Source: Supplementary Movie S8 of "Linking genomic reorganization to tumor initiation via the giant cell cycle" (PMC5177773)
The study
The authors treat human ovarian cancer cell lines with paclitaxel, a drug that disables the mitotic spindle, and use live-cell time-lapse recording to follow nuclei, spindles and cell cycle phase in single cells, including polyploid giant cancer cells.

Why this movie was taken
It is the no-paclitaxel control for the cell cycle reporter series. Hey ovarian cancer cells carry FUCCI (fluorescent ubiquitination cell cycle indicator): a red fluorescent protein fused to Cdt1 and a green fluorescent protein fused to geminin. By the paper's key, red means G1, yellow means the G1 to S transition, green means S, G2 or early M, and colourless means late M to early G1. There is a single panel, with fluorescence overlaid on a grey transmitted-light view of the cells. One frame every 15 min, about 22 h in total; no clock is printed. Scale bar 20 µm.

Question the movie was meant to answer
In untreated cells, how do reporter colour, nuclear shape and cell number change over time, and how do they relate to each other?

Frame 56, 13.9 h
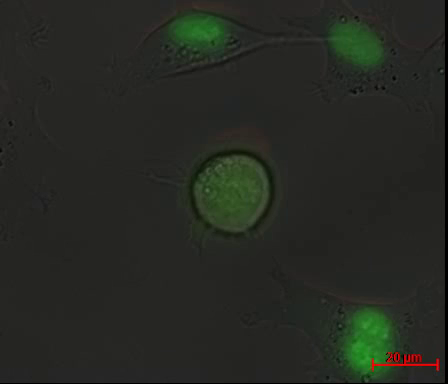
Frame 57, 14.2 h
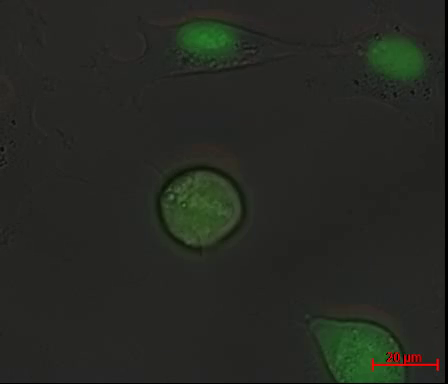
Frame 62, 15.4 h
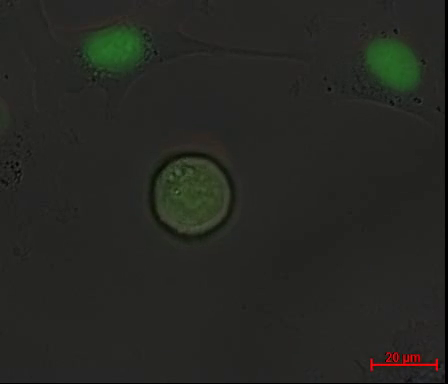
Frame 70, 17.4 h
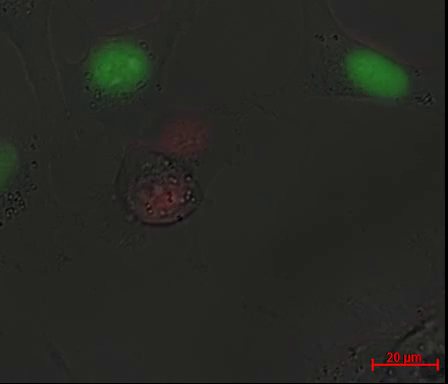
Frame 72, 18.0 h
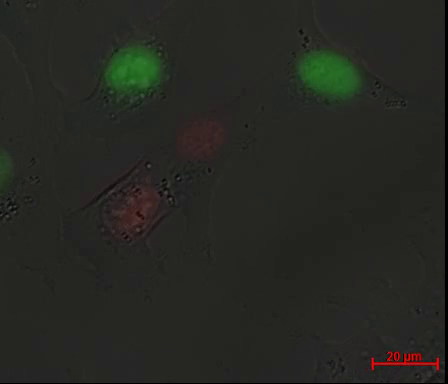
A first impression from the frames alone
Possible tilted division: no furrow, then one flat product beside or beneath one still round. Seen: retraction fibres become sparse during the delay; the cell elongates and blebs at 15.9 h, is compact again at 16.2 h, and no furrow is resolved. By 16.9 h a flat Cdt1-positive nucleus lies against a thick-edged round body with its own Cdt1, which spreads only around 17.4-18.0 h. Known: substrate adhesion and retraction fibres help keep the spindle parallel to the substrate. Inference: lost anchorage let the spindle tilt, so one product landed on the substrate and the other lay above it. This would explain the hidden furrow, the recompaction and the unequal re-spreading together. Furrow regression or a daughter crawling under its sister are alternatives.

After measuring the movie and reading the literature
Loosely held dividing cell: daughters flatten unevenly
In one untreated cancer cell that kept almost no visible anchoring threads during a slow division, one daughter flattened about an hour before the other, but plainly side-by-side divisions show shorter lags too, and the suspected tilt cannot be seen in this flat movie.

The tilt at the heart of this idea cannot be tested here: S8 has no z-stack, spindle or chromosome label. The comparisons that could be made lean against needing it.

A rounded mitotic cell normally stays tied to the dish by retraction fibres, with its spindle lying flat so that both daughters land together. Did this untreated Hey cell lose that tie, tilt, and set one daughter down first?

The uneven landing is real, in one cell. It stays round about two hours and its fibres vanish: surrounding texture drops from about 1 to 0.47-0.53, the level of empty background. By eye, three other mitoses in the movie are quicker. At f64 it elongates (aspect ratio 1.53) and at f65 is partly compact (1.33). From f66 a flat Cdt1-positive nucleus lies next to a thick-edged round body that flattens only by f71, a lag of 1-1.25 h.

The geometry is less hidden than described. Two Cdt1 domains already lie about 9.3 µm apart in the plane at f64, the nuclei are 19.7 µm apart at f66, and a narrow connection is visible. The outline shows no clear waist at f64-65. The red smear above the cell before f66 is a compression ghost. Two separate cells persist, so furrow regression is very unlikely.

Controls separate tilt from lag. In S8 a plainly side-by-side division has one daughter flattening about 0.5 h before the other, and 1 of 3 side-by-side divisions in S13 does likewise. In S1, 1 of 3 mitoses has a plate that swings and then one sharp and one defocused chromosome mass, so tilt occurs in untreated Hey cells; yet its daughters spread nearly together. The combination was seen in no other cell. I therefore favour uneven re-attachment after a sideways division (0.5) over oblique division (0.35). The late daughter's larger nucleus leaves some room for unequal division (0.1).

Fig. 3B shows this very cell but skips the uneven spreading; the text passages read, legends and Supplementary Fig. S1 do not mention it. The biology is published: uneven daughter adhesion after delayed metaphase on ASK1 depletion, and fibre severing with tilted spindles under oncogenic Ras. Another study finds more tilt with stronger adhesion.

Verdict: a genuine, ordinary example. Shown: lost fibres, a slow mitosis and uneven spreading in one cell. Not shown: tilt, or fibre loss as cause. Z-stacks with labelled chromosomes would decide.

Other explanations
1. Oblique (tilted) division, first reader's idea: about 0.35. FOR: fibres gone before anaphase; flat daughter beside a thick-edged one; 9.3 µm projected separation at f64 against roughly 12-15 µm in S1 (my conversion of a check centroids at about 0.77 µm/px), though timing or coarse colour could explain that; S1 cell C shows a tilted, rotating spindle is possible in untreated Hey cells (broad plate f49-55, swing f56-60, one sharp and one blurred mass at f62, gradients 2.04 and 1.36). AGAINST: lateral domains and nuclei; in cell C both anaphase plates lie in one view at f61, and both daughters stay round to about f70-71 and then spread within about two or three frames of each other, so tilt there did not give a long lag; side-by-side divisions give lags without tilt. A purely vertical axis at f64 is excluded.
2. Unequal division with the larger product spreading later: about 0.1. FOR: checks. AGAINST: half-maximum nuclear areas are 106 and 93 µm² at f68; the difference grows afterwards.
3. Furrow regression or binucleate cell: below 0.03; two separate cells persist.
4. Daughter crawling beneath its sister: about 0.02; no stacking is seen at f66.
5. Artefact: the red ghost and focus offset are real but do not make the one-flat, one-round pair at f66-69.

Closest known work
Nearest in phenotype: PMC5048754 (ASK1, 2016; opened). ASK1 depletion in HeLa gives prolonged metaphase, spindle misorientation and 'uneven timing of daughter cell adhesion to the substratum', with daughters in different focal planes. Differs: needs knockdown.
Nearest in mechanism: PMC7614879 (Ganguli 2023; opened). HRas-V12 in MCF10A severs retraction fibres, destabilises and tilts spindles above 30°, with an apical daughter and altered respreading; dislodging mitotic cells mimics mitotic-exit defects; controls tilt transiently and correct within about 21 min of anaphase. Differs: induced Ras and x-z imaging; here one unmanipulated Hey cell without z.
PMC4949487 (Taneja 2016; opened): stronger adhesion gave more tilt in HeLa (9.7° against 5.5°), against a simple 'less adhesion, more tilt'.
PMC4323648 (ILK; title and abstract opening only): integrin link to spindle orientation. Toyoshima and Nishida 2007 (PMC1829369): seen only as a citation.
Left as new: only that it is seen once in an untreated Hey cell.

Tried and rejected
- Tilt as the favoured reading: I first put it at 0.5; lowered to 0.35 after checks showed lags without tilt and tilt without a long lag.
- Plate orientation from inner texture: anisotropy 1.03-1.29 with unstable angle; the bar at f57 is not reliable.
- Outline waist: none clear at f64-65.
- Splice: frame differences smooth at f57-72 (1.4-2.7).
- Early flat nucleus at f64-65: colour ghost.
- KRAS status of Hey as a link to the Ras paper: search gave nothing usable; no claim made.

